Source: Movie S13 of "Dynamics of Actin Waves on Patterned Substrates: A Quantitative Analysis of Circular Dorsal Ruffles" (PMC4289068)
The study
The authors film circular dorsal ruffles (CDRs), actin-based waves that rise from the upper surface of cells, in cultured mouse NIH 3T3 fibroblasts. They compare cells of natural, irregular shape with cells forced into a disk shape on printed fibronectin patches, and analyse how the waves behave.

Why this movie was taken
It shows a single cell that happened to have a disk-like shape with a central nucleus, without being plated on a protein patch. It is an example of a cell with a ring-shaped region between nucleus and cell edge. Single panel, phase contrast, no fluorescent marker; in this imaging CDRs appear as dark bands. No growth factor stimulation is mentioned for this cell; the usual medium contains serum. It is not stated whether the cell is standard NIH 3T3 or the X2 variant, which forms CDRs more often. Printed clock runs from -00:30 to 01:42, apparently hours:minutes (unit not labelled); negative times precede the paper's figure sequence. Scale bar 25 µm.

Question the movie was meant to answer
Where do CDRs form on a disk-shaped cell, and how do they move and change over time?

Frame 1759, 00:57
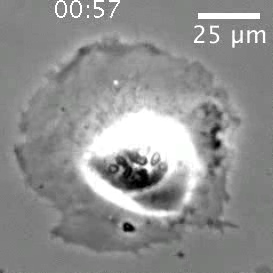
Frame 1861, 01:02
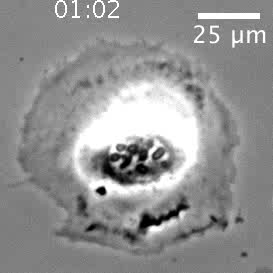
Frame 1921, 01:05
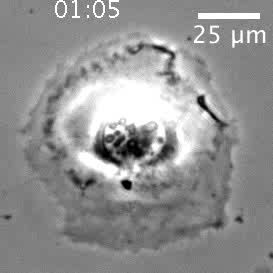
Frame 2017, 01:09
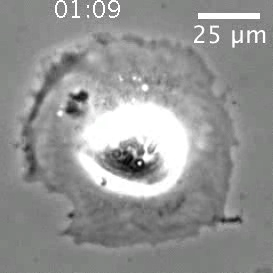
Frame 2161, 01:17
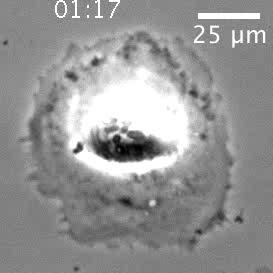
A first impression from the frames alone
The rotating wave seems to be ended by a fragment shed from its own trailing end. Frames: a fragment remains at the upper right by about 01:00 where the wave's tail had been. It sharpens by 01:04, sends one piece counterclockwise, joins the sparse left-flank ruffles by about 01:06, and the joined arc shrinks to a fading patch by 01:09. Established knowledge: in excitable media, wave breakup beside recovered tissue can create a counter-propagating front, and colliding fronts can annihilate; circular dorsal ruffles are also known to fuse. Inference: a rotating actin wave may carry its own means of termination, much as a re-entrant wave can be ended by a retrograde front. Independent nucleation at the upper right remains possible.

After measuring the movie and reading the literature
A ruffle's leftover tail re-opens and meets it
Once in one round mouse cell, a piece left behind by a circling surface ruffle persisted, grew back into a new ruffle and fused with its parent before both shrank away, but in two other endings in the same cell the second ruffle appeared without a visible parent piece, so the leftover is one possible seed and not a shown off-switch.

Circular dorsal ruffles are actin waves on the upper surface of fibroblasts. On this chance disk-shaped cell they travel round the nucleus. The first reader saw a piece left behind by a clockwise ruffle, took it for the ruffle's tail, and proposed that it ended the rotation.

What speaks against that role comes first. Of three traced endings of clockwise waves, only one involved a surviving tail. At 01:24-01:35 the sequence nearly repeats, with an arc at the top, fusion on the left and closure at the upper left, but the upper-right tail had fallen to near background and the arc appeared fresh. The Fig. 5 orbit died while a ring with no visible parent piece appeared opposite. In the event itself contact did not stop the clockwise end: about 0.24 µm/s before and 0.20 after, until closure four minutes later. The wave was already fading before contact (the numbers are partly contaminated by a debris particle). It had covered less than one turn, so it is not the orbiting wave of Fig. 5. The left-flank ruffles appear nearly together, so a front running from the fragment is not shown there.

What is seen is nevertheless real. One dark band spans 49-106° at frame 1786 and splits by 1791. The upper part is found in every sampled frame to 1896 and its darkness never falls to background. It shrinks inward, re-opens outward, and a dotted arc spreads over the top. Arc and clockwise wave join at the lower left around frames 1926-1936, and the fused arc closes at the upper left by about 2020.

Other movies support the parts, not the chain (0 of 4). In S7 a large ruffle breaks into three pieces; one re-opens, two die. In S9 both division products die. In S10 two ruffles fuse.

The paper reports division, fusion and annihilation on collision, and spirals, and plots only the first 26 minutes of this cell's orbit. A later model paper has colliding fronts fusing and contracting fronts vanishing. What is left is one case in which the colliding front is the wave's own tail. Cause, and whether signalling stayed continuous in the fragment, are untested: phase contrast with a saturated halo cannot show either. An actin or PIP3 reporter on ring-shaped cells could count how often the second front descends from the first, and local inhibition of the fragment could test whether it matters.

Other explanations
(a) Independent nucleation at a favoured top or upper-right site. For: arcs arise there without a preceding piece at about frames 2021 and 2341-2356; dots appear at 324-336° ahead of the arc in the event itself. Against: fragment present in every sampled frame 1791-1896. Sole cause 15%; contributor about 50%.
(b) The wave was dying anyway at the indented lower-left edge. For: darkness down about 58% from 1871 to 1921 (partly debris). Against: the clockwise end kept moving inside the fused arc. Main cause of the ending about 35%; compatible with the best explanation.
(c) Artefact. Splice excluded. Debris separable in images, less so in the numbers. Halo could hide a thin link or gap, also in the replay, where a small hook on the right (2341-2351) also lingers behind the wave and then fades. About 5%.
(d) Retrograde front killing a re-entrant wave in the strict sense. Against: no stop on contact, and the wave covered less than one turn (about 50° at 1731 to 315° at 2011), so it is not the Fig. 5 orbit. About 5%.

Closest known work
Nearest opened: PMC4289068 (source; opened). Same cell type and the same component events (division, fusion and annihilation on collision, spirals). Left as new: the colliding front being the wave's own surviving tail, seen once. PMC5481797 (opened at passages): bistable-front model and experiments on CDRs; two colliding fronts fuse into one closed front, contracting fronts annihilate, wave instability gives spirals and break-up. Same class of behaviour; no ring-shaped cell and no self-shed counter-front in the passages read. PMC3080874, PMC5902610, PMC2851664: search abstracts only, not opened.

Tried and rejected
First polar kymograph returned nothing; redone. Left-flank onset timing gave different orders in two versions, so no counterclockwise speed is claimed. 'Tail always seeds the counter-front' rejected by the replay and the arc at frame 2021. 'Contact stops the wave' rejected by the ridge fit. Bottom-sector count for the first orbit was contaminated by debris and the moving halo and would have put onset too early; images used instead. A further clockwise wave fading at lower left near frame 1666, with a ring already on top, was not traced for parentage and is not counted.

